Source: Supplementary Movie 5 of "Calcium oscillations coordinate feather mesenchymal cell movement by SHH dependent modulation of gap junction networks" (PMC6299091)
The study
The authors culture dorsal skin from chicken embryos and use imaging, channel blockers and other tools to ask which calcium channels and cell-cell junctions are active in growing feather buds.

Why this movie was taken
It is one of a set testing the calcium response to KCl, which depolarizes cell membranes, at different stages. This is a Hamburger & Hamilton stage 35 skin explant, with no blocker mentioned, perfused with high KCl (100 mM) on a confocal microscope at 38.5 °C. Cells carry a virus encoding GCaMP6s (green, brighter when calcium rises) and mCherry (red, reference for expression level). Left: green and red together. Right: GCaMP6s/mCherry ratio in pseudocolour, apparently blue for low and warmer colours for high. The bud contains epithelium and mesenchyme, but neither is labelled in the frames. The clock runs 00:00 to 09:00, probably min:s. When KCl enters and leaves is not marked in the frames shown; bath exchange takes up to 2 min. Scale bar 50 µm.

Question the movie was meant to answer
Does calcium in the bud change when KCl is applied, and if so when, where and in which cells?

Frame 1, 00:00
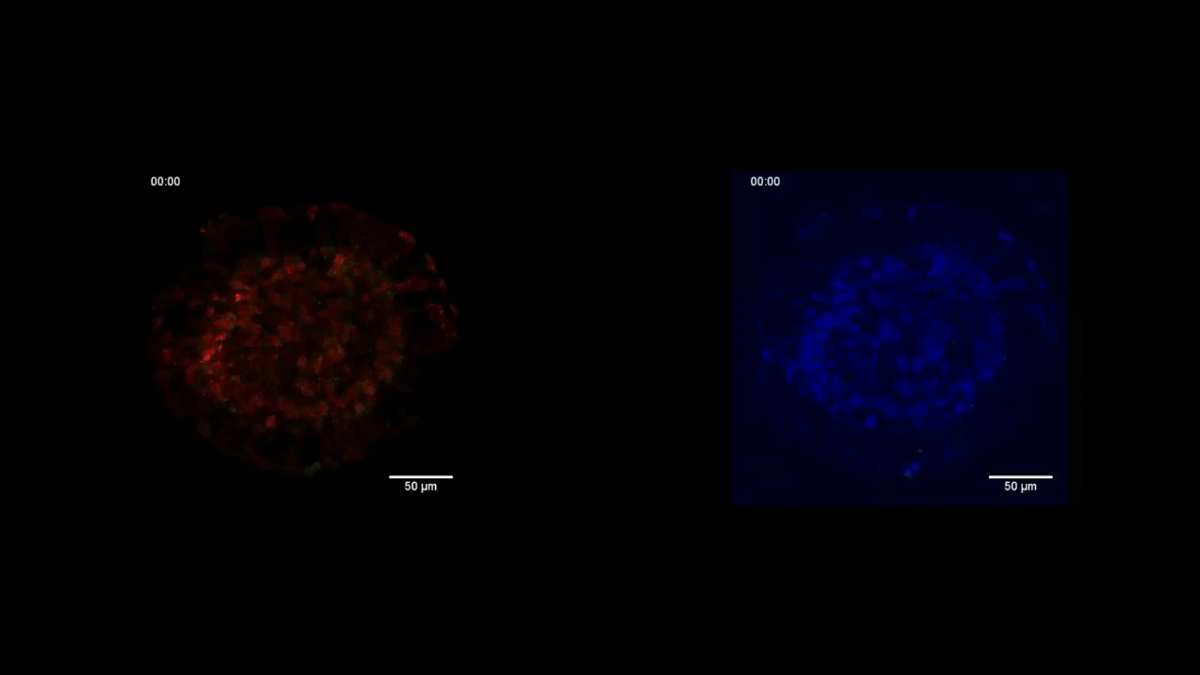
The feather bud is a dome of epithelium over a core of packed mesenchyme, and at rest its cells hold cytosolic calcium very low. In animal cells generally, pumps in the plasma membrane and endoplasmic reticulum keep it near 100 nM, against millimolar calcium outside. Raising external potassium to 100 mM shrinks the potassium gradient that sets the resting potential, so membranes depolarize. Cells with functional voltage-gated calcium channels should then admit calcium, and internal stores or gap junctions could amplify or spread the signal. The experiment therefore asks which bud cells, at this stage, can turn depolarization into a calcium rise.

For now the bud looks quiet. mCherry shows that many cells carry the virus, densely in a rounded central mass and more sparsely in a surrounding zone, yet GCaMP6s is faint and the GCaMP6s/mCherry ratio sits at the bottom of its scale almost everywhere. The central mass is probably mesenchyme and the outer zone probably epithelium, but neither is labelled. Dark gaps may simply be uninfected or out-of-focus cells, so they do not show low calcium. A single frame also cannot exclude occasional spontaneous transients; it gives a low baseline, presumably before KCl arrives.

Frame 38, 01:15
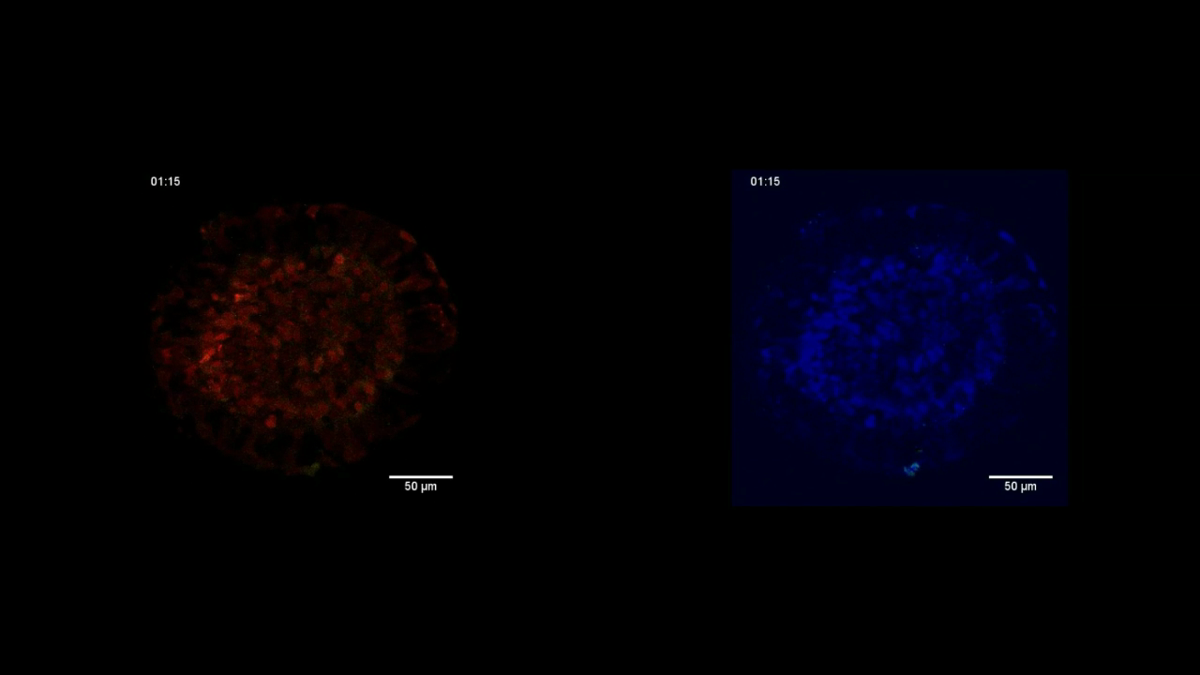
The bud's cells are holding calcium low and steady: across these 75 s the GCaMP6s/mCherry ratio stays near the floor of its scale in both the central mass and the surrounding zone, and over the core it drifts slightly down. No wave or synchronized rise appears, so calcium extrusion and store uptake are probably keeping pace with leak. This strengthens the resting baseline that a single frame could not establish.

The quiet is not absolute. One spot smaller than a cell lights up in the central mass at about 00:31, peaks near 00:40 at roughly four times its starting GCaMP6s, and is gone by 00:50. It persists through several scans taken about 3 s apart, so detector noise is unlikely; a local calcium release or the pulse of a cell only partly in the optical section fits better, and no neighbours follow. A tiny cluster at the bud's outer margin has a raised ratio from the start and only flickers; leaky, dying cells or weak mCherry could explain it.

The silence does not yet show that the cells are unresponsive to depolarization, because KCl may not have reached them.

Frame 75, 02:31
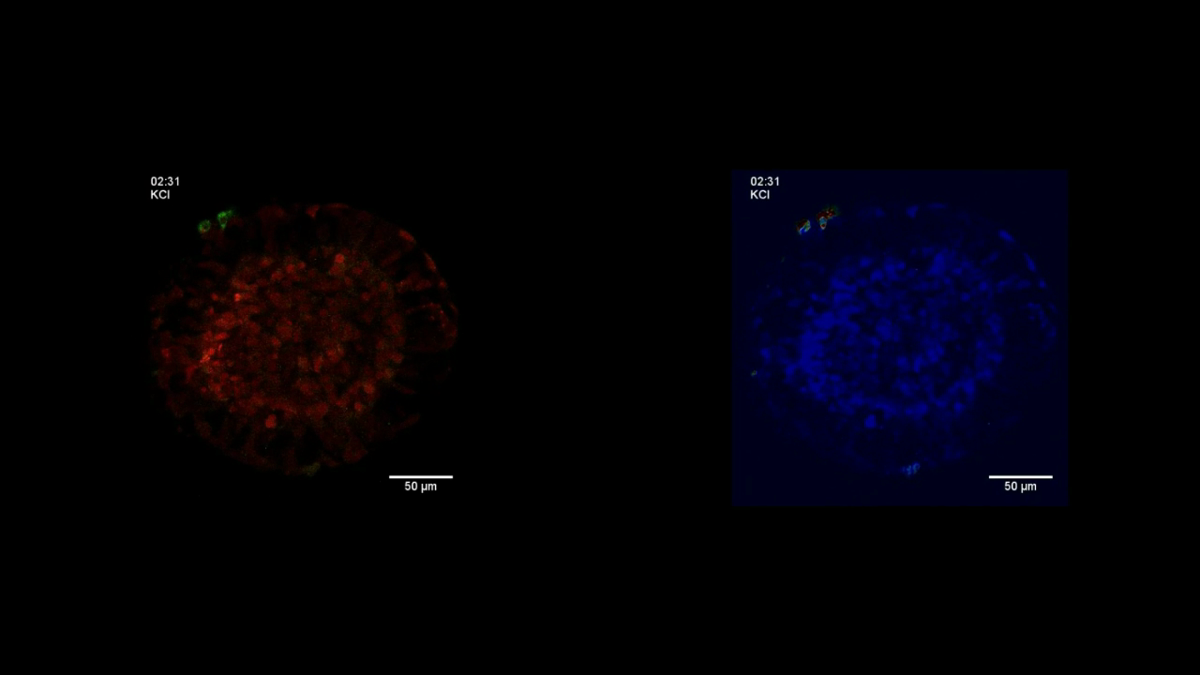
Two neighbouring cells at the bud's outer margin have raised their cytosolic calcium one after the other, while the central mass stays at baseline. The KCl label appears at 02:00, so the earlier quiet was a true pre-stimulus baseline. Both cells are silent at 02:22. By 02:25 one is bright and its neighbour, about 15 µm away, only dim; by 02:28 the neighbour has become the brighter of the two, and by 02:31 the first is already fading slightly. GCaMP6s itself brightens, so weak mCherry alone cannot explain their high ratio. The signal forms rings around dark centres, probably cytoplasm around nuclei that hold little of the sensor. The mCherry pattern around them holds still, arguing against a focus shift.

The short lag, about one scan, would fit a signal passed between coupled neighbours, but also a shared trigger reaching two cells with different delays. A third, weaker site lights up farther round the margin by 02:31, too far away to be part of the same pair.

Surface cells, probably epithelial, should meet incoming potassium first, so depolarization may be opening voltage-gated calcium channels there. Store release, a response to flow or osmotic change, or coincidental spontaneous transients would look similar. With exchange taking up to 2 min, the core's silence may only mean that potassium there is still low.

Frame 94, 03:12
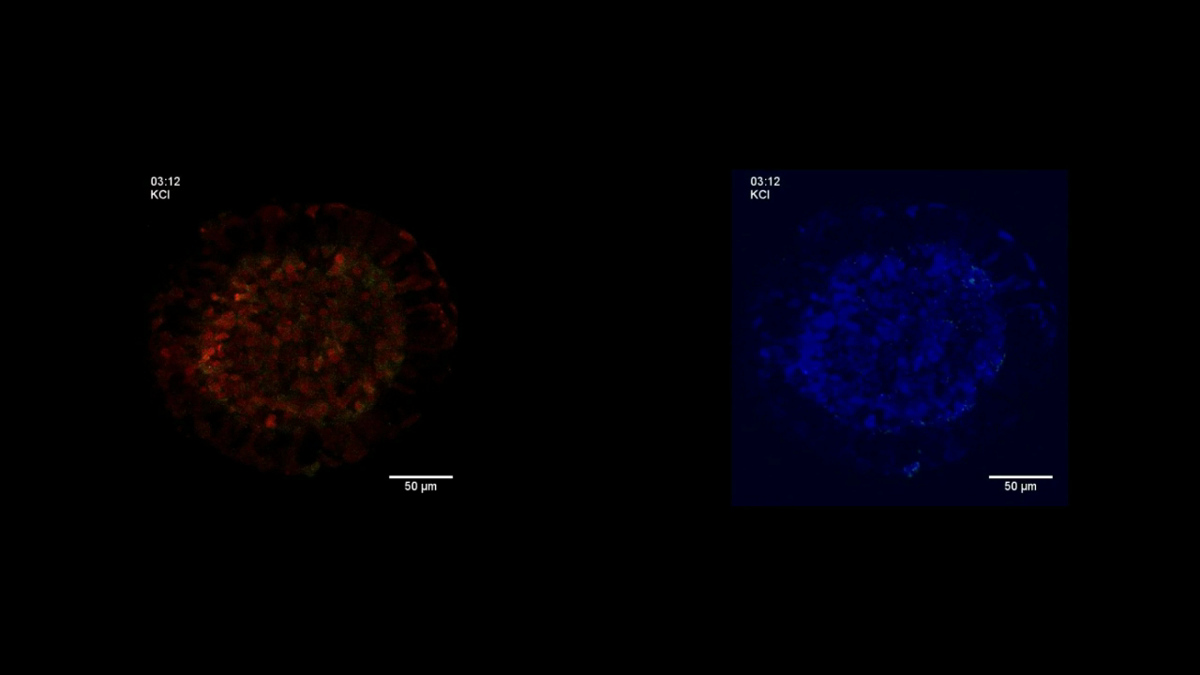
The central mass, probably mesenchyme, is beginning to raise its calcium. Averaged over the core, GCaMP6s leaves its baseline at about 02:41, some 40 s after the KCl label appears, and by 03:12 is about 60% above its pre-KCl level. The gain is similar in the centre and on the two opposite sides, so the tissue is starting up nearly together. The first high-ratio patches appear along the rim, most of them on the side where mCherry is weak, because the same GCaMP6s gain lifts the ratio further there. Rim cells on that side may lead by a few seconds at most, so potassium arriving first at the rim is not needed to explain the pattern.

No travelling front suggests cell-to-cell spread. The rise is still small, but its broad, steady GCaMP6s gain argues against noise. Potassium depolarizing the core and opening voltage-gated channels would explain it.

The two outer cells have meanwhile returned to baseline by about 02:47, and the third outer site has faded too, though the KCl label remains. Channel inactivation plus calcium pumping could end a KCl response, but such brief isolated pulses fit spontaneous transients equally well. Most of the outer zone stays quiet, which weakens my idea that surface cells respond first.

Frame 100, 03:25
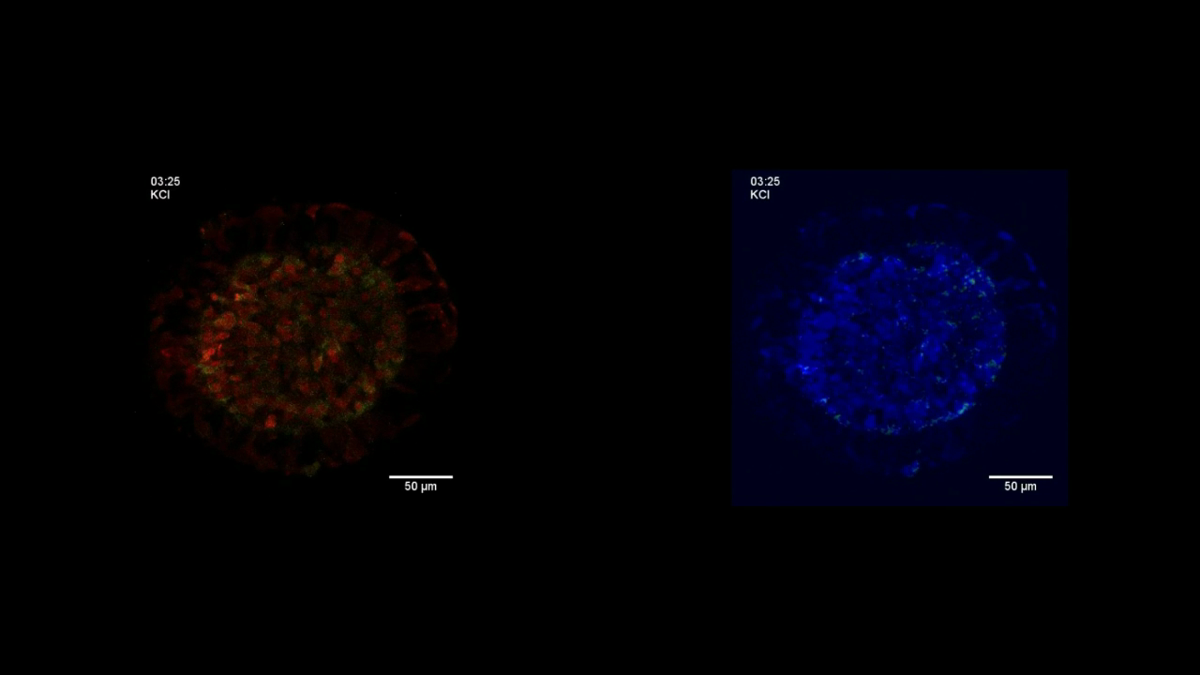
The core cells are raising calcium together, and the rise is holding rather than pulsing: by 03:25 GCaMP6s over the core has doubled from its pre-KCl level while mCherry barely changes. In these 13 s high-ratio patches fill in along most of the rim and at scattered interior spots. They are densest on the mCherry-poor side, but GCaMP6s gains about as much in the centre and on the opposite flank, so the patches mark where the ratio first becomes visible more than where calcium first rises. Many specks are smaller than a cell and lie where mCherry is dim, so their exact values are unreliable.

Interior and rim cells climb without a continuous front. This fits potassium building up throughout the core and depolarizing its cells in step, with voltage-gated entry the likely route. Store release could add to it, and gap-junction coupling could be helping to keep neighbours in step.

The outer zone carries mCherry yet remains quiet. If it is epithelium facing the bath, late potassium arrival cannot easily explain its silence, so the core, probably mesenchyme, may be more responsive to depolarization.

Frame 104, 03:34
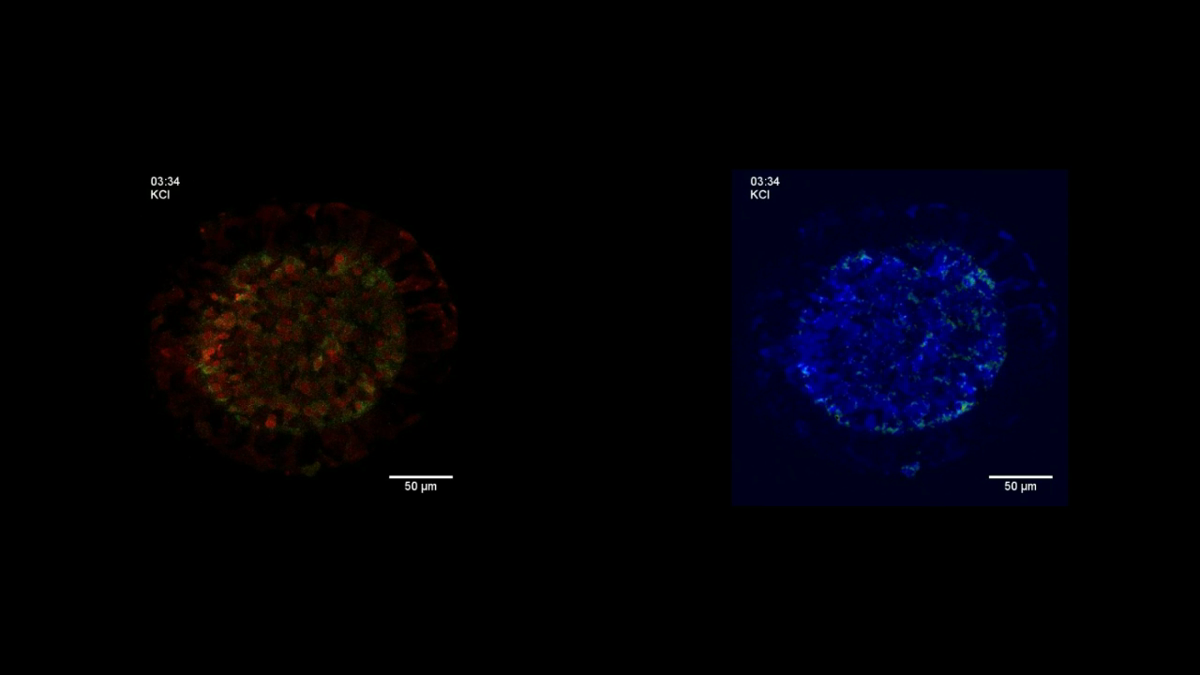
The core cells are still loading calcium, and the rise is speeding up: core GCaMP6s gains more with each scan, reaching about 2.7 times its pre-KCl level by 03:34, and high-ratio patches thicken along the rim and multiply inside. The interior on the mCherry-poor side shows the most patches and the opposite interior only scattered points, yet GCaMP6s has risen by about the same amount on both flanks and in the centre. The asymmetry is therefore mostly one of reporter balance, and gives no good evidence that potassium builds up unevenly or that one side carries more channels. No cell-to-cell wave is evident.

GCaMP6s generally responds within about a second, so this tens-of-seconds climb probably reflects gradual depolarization with sustained entry, perhaps aided by stores, rather than a slow sensor.

Patches now join into short, net-like strands between mCherry-bright bodies. If mCherry fills nuclei and GCaMP6s mostly does not, these strands are thin cytoplasm, so the sub-cellular specks I distrusted may partly be real signal. The outer zone remains quiet, further supporting a core-selective response.

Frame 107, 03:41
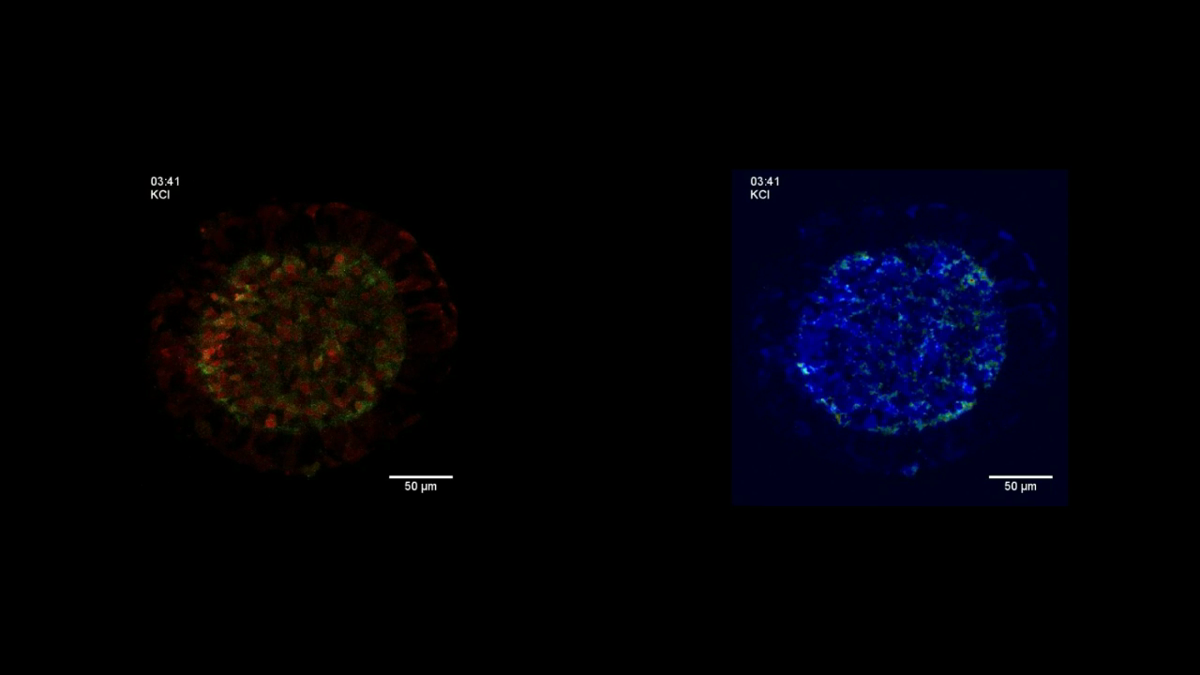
The calcium rise now becomes visible in the ratio through the depth of the core, not only near its rim. By 03:38 small raised patches have multiplied in the interior, and by 03:41 they link into strands across the centre and toward the mCherry-rich flank. Core GCaMP6s is about three times its pre-KCl level and still climbing at nearly its steepest so far. Patches already raised along the rim stay up and climb further, so cells keep gaining calcium. Such cumulative gain without decay suggests that entry, probably through voltage-gated channels, still outpaces pumping and any channel inactivation.

The strands appear without a moving front, again fitting cells depolarized by a shared, building potassium rise, though coupling could be helping to even it out. The lowest ratio lies on the flank where mCherry is brightest, but GCaMP6s gains as much there as elsewhere. That flank is therefore not lagging in calcium; its strong mCherry holds the ratio down.

The outer zone remains quiet, so the response is still core-selective.

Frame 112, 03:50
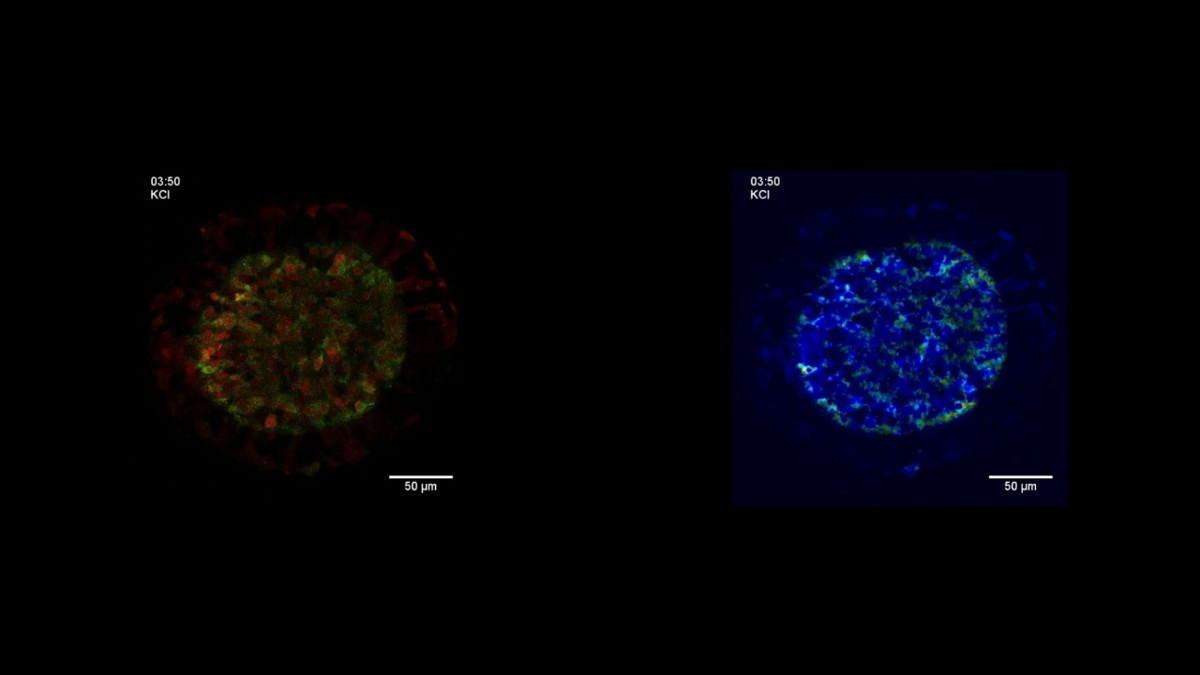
The core is in a tissue-wide calcium rise: over these 9 s its cells keep gaining calcium and the separate strands join into a fine mesh through most of the centre. The gain is steady from scan to scan, with no decay, and takes core GCaMP6s to nearly four times its pre-KCl level. Sites along the rim climb to higher ratios while new ones appear inside, so continued entry, probably through voltage-gated channels, still exceeds removal. mCherry holds nearly steady, so this is not just a ratio effect.

More of the raised signal now curves around low-ratio centres, strengthening the idea that the mesh is cytoplasm around nuclei. One such ring, among the highest in the core, sits at the edge of the mCherry-rich flank. Late potassium there therefore cannot explain its low-ratio neighbours; reporter balance, or channel number, may differ between cells.

No front crosses the core, although such simultaneous recruitment could hide coupling. The outer zone still shows no matching rise.

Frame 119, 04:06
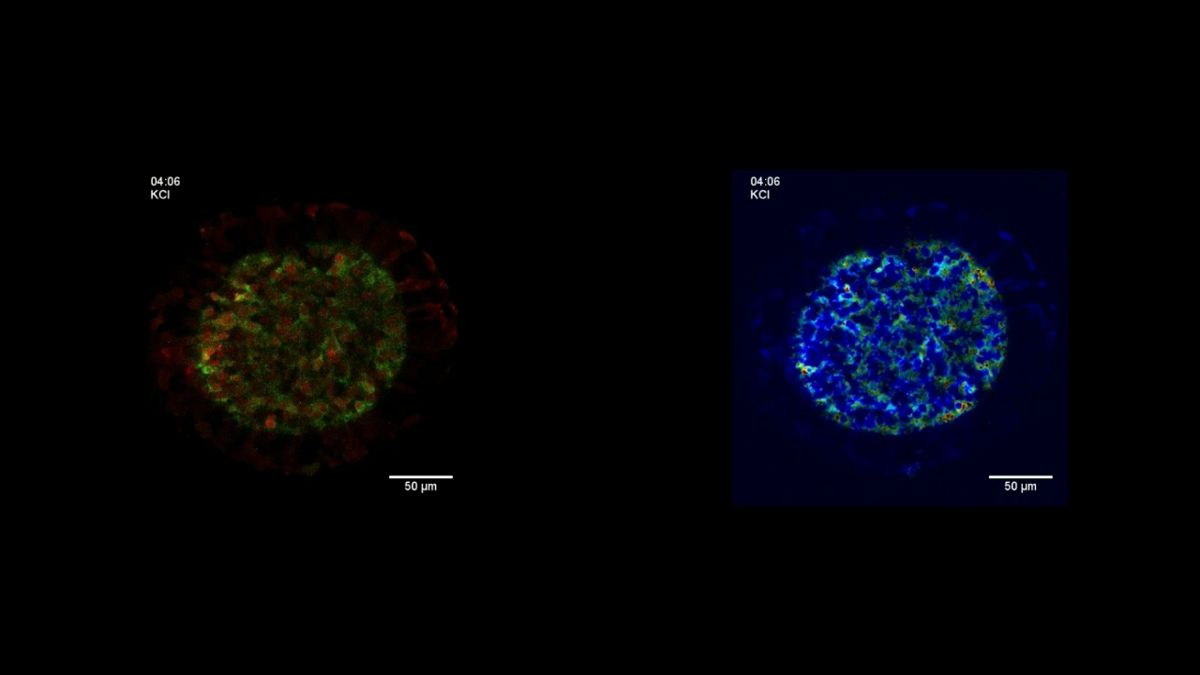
The core cells now carry raised calcium throughout, and they are still gaining it about two minutes after the KCl label appeared: core GCaMP6s is close to five times its pre-KCl level. From 03:50 to 04:06 the cytoplasmic mesh thickens and closes around more of the rounded low-ratio centres. If those centres are nuclei with little sensor, they say nothing about nuclear calcium. Sites along the mCherry-poor rim reach the top of the ratio scale from about 03:53 and mostly stay there, but the hottest specks have only about half the core's mean mCherry, so their values are exaggerated.

Strands now outline more cells on the mCherry-rich flank too. GCaMP6s there has risen alongside the rest of the core, so these cells respond as fully as the others, and strong mCherry makes their rise look smaller.

With no plateau or decay, calcium influx or release still exceeds removal. Sustained depolarization through voltage-gated channels fits, but without a blocker, stores remain possible. The outer zone still shows no matching rise.

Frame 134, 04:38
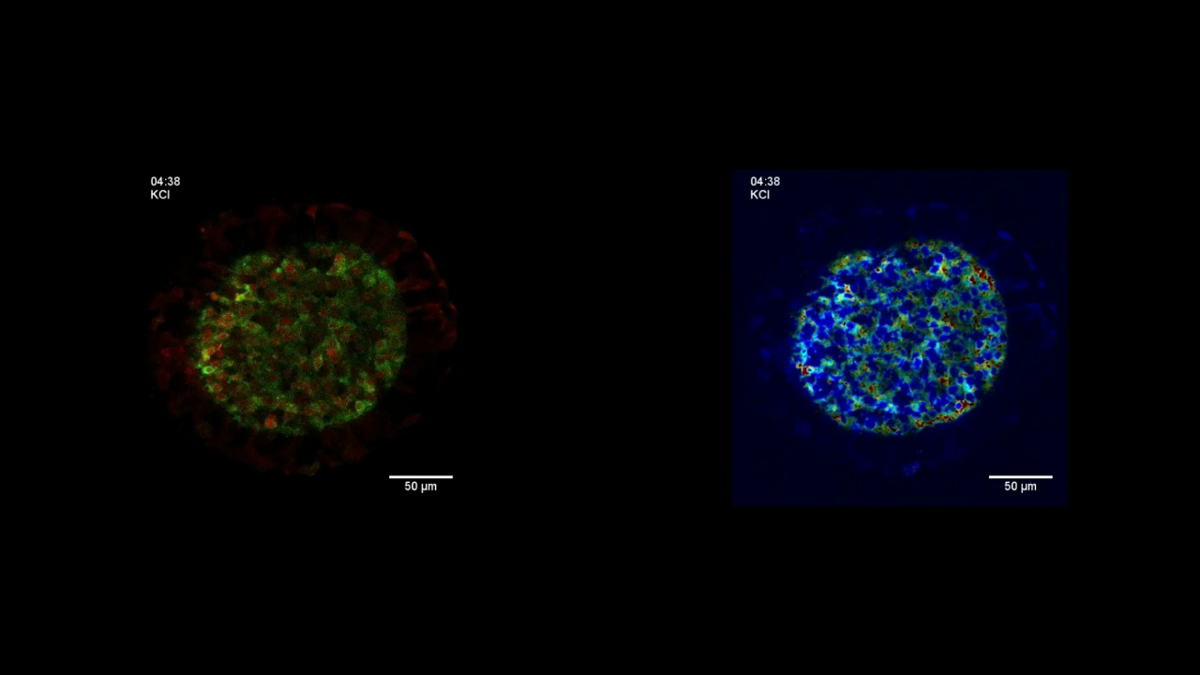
The core cells have shifted from being recruited to loading more deeply: few new areas join over these 32 s, but those already raised keep climbing, and core GCaMP6s gains about another fifth while the gain per scan shrinks. High-ratio clusters along the mCherry-poor rim enlarge and persist, and more appear inside. Single interior specks still flicker, so the trend is clearer than any one site. On the mCherry-rich flank, GCaMP6s now forms distinct rings around mCherry-bright centres, further evidence of cytoplasmic calcium around nuclei.

Bath exchange should be nearly complete, and potassium should diffuse across tens of micrometres in seconds unless tissue barriers slow it. Arriving potassium alone therefore explains this late climb less well; continued influx or store release is likely. In neurons, high potassium keeps cytosolic calcium raised for as long as it is applied, with L-type channels among the sustained routes (PMC7711227), whereas T-type channels inactivate within a fraction of a second, so a slowly inactivating channel is my guess.

The outer zone stays quiet, making delayed potassium arrival an even weaker explanation for its silence.

